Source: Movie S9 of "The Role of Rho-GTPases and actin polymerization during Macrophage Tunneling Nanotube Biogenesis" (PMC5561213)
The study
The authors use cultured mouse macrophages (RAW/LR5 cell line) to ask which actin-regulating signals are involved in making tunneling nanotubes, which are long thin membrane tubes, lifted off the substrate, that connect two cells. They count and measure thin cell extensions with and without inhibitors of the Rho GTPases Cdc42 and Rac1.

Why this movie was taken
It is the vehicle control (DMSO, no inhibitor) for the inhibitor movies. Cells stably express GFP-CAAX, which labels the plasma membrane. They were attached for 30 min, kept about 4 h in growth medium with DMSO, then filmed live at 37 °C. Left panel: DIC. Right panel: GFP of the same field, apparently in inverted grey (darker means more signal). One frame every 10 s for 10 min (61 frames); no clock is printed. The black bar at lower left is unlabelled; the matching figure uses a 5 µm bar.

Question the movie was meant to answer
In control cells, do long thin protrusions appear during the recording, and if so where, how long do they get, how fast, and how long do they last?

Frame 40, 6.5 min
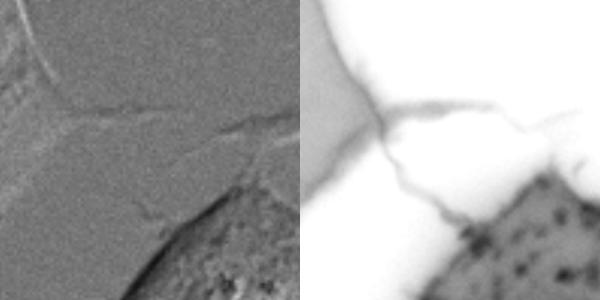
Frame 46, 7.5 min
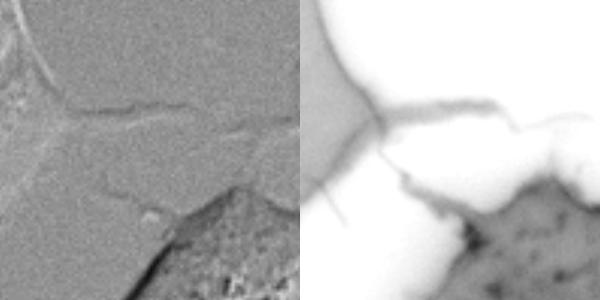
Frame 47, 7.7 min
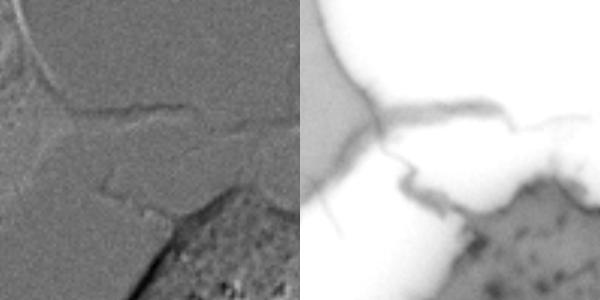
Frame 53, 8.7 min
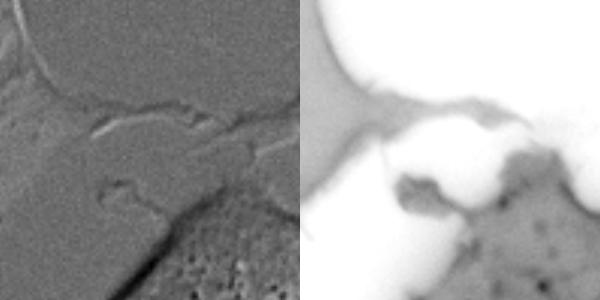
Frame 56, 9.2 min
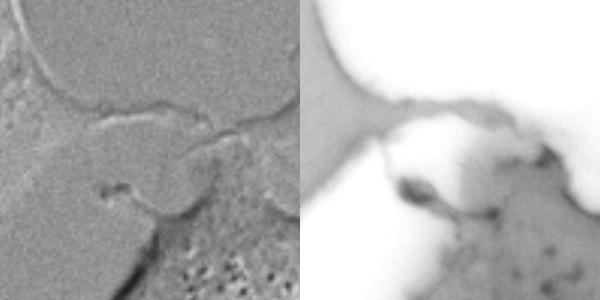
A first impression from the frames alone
A buckled stretch of the thread becomes a paddle-shaped sheet on a narrow stalk. Seen: the root widens into a web (6.8-7.3 min), the shaft folds into an S-shaped kink (7.7 min), GFP-CAAX becomes dense at the kink (8.0-8.2 min), and the same place opens into a flap about 3 µm wide by 8.7 min (if the bar is 5 µm). The flap stays joined to its cell by a narrower neck. Known: filopodia can become lamellipodia, usually at the base or along the shaft. Inference: buckling may come first and supply the site, for example if sharp curvature or slack membrane favours branched actin partway along the thread. A thread-to-sheet change within a cell-cell link is not covered by the background, and the arrow is gone well before it happens (last seen at 5.3 min).

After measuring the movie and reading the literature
Cell thread widens from base, then forms paddle
In one filmed case, a thin thread between two macrophages first widened at its base and then, within the same ten seconds as a sharp S-shaped fold, farther out, leaving a paddle about 2.5–3 µm wide on a narrower neck; the fold was not seen to come first, and the cause was not tested.

Not testable here, first: there is no actin marker, no z-stack and only one recording, so the cause of the sheet is unknown. The claim kept is about order, in 1 of 1 thread.

What happens. A thread from the lower-right macrophage touches its neighbour and has a bend from about 3.2 min. At 6.7 min its root begins to flare into a web; the web collapses to a ribbon at 7.5 min; the shaft folds into an S at 7.7 min with dense membrane signal just after; by 8.7-8.8 min there is a paddle up to 2.7-2.9 µm wide on a narrower neck. DIC shows the kink and flap too. The first reader described it correctly, including the scale.

What comes first. The root half doubles in width between frames 40 and 42 and peaks at 45, two frames before the S-kink. The bend stood about 4 minutes without a lasting sheet. A buckle that comes first and supplies the site is therefore not supported. It is not excluded either: the far half widens in the same 10 s as the kink, and the bend segment was slightly thicker than its rootward neighbour at frames 40-43.

Is it a travelling wave? Only partly shown. The front creeps at 1.1-1.5 µm/min, stalls at frames 45-46, then steps 2.5 µm in one frame. A smoother advance appears at a lower threshold. Sliding or unfolding of slack membrane fits the step as well. The paddle's far edge then holds for over 2 minutes, near the bend to within about 1 µm.

How general. None of 4 independent movies shows the full sequence. S8 is the same recording rotated, contrast-enhanced and labelled BWD instead of DMSO control. In the same field, the neighbour's thread also ends as a paddle.

Known or new. Fig. 4a shows the clump at 480 s without comment; Fig. 3a stops earlier. Fibroblast filopodia carry Arp2/3 at bends and can sprout lamellipodial networks, neurites widen from the base in Rac1-driven actin waves, and the paper reports Rac1 activity along such threads in other cells. This is best read as a new instance of a known kind. What remains new is the time order in a single macrophage cell-cell thread. LifeAct and Arp2/3 imaging in 3D, scoring many threads for whether sheets start at roots or at bends, would decide it.

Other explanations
1. Buckling first, curvature triggers the sheet: about 15%. For: points (a) and (c) above; Arp2/3 with vinculin reported at filopodial bends (PMC2639383). Against: root web precedes the S-kink; the older bend stood about 4 min without a lasting sheet.
2. Passive slack or retraction folding membrane, perhaps with the web's membrane sliding outward and then unfurling: about 25%. For: one-frame jump, simultaneous kink and dense GFP, thinning far strand, root half narrowing as the far half widens. Against: area and summed darkness keep rising to 53, though intensities are display-scaled and not a membrane mass.
3. Pre-existing ribbon rotating, or focus: about 5%. Against: rising signal, DIC change, root web first. No z-stack, so not excluded.
4. Vesicle or bleb moving in the thread: about 5%. Against: ragged flap outline with bright folds.

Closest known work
Nearest: PMC2639383 (opened): Arp2/3 in angled and clubbed filopodia, with vinculin often at bends; no angled filopodia with dominant-negative Rac1; lamellipodial networks sometimes protrude from filopodia (partly unpublished data). Same: sheet from filopodium, link to bends. Differs: fibroblasts, no time order of root, bend and sheet, no cell-cell thread.
PMC4805541 (opened): neurite actin waves, base to tip, 2-3 µm/min, widen the shaft, growth-cone-like, Rac1-induced. Same: widening begins at base. Differs: thicker microtubule-containing neurites, actin imaged; speed here is not well enough determined to match.
PMC3791455 (opened): macrophage filopodium contact then local lamellipodium from the cell body; no shaft paddle in the passages read.
PMC8960877 (opened): filopodia buckle by actin twist; no sheet in the passages read.
PMC4167701, PMC5741660, PMC5372798: abstracts only.
Left as new: the time order in one macrophage cell-cell thread.

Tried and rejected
S8 as a repeat: rejected, same recording. Path-based kymographs: path failed at frames 19 and 54 and cuts the paddle's edge after 48, so late widths come from the fixed-axis strip. Integrated GFP in S8: not used, CLAHE. Centreline residual as a kink measure: 0.02-0.24 µm with no clear step at 47, so the kink is dated by eye. A 3.4 µm/min wave speed and a match to neurite waves: dropped, since the pre-jump rate is 1.1-1.5 µm/min. Movement of thickenings on the second thread: read from a kymograph by eye, not tracked. S10/S11 as a Rac1/Cdc42 test: rejected, no comparable thread.

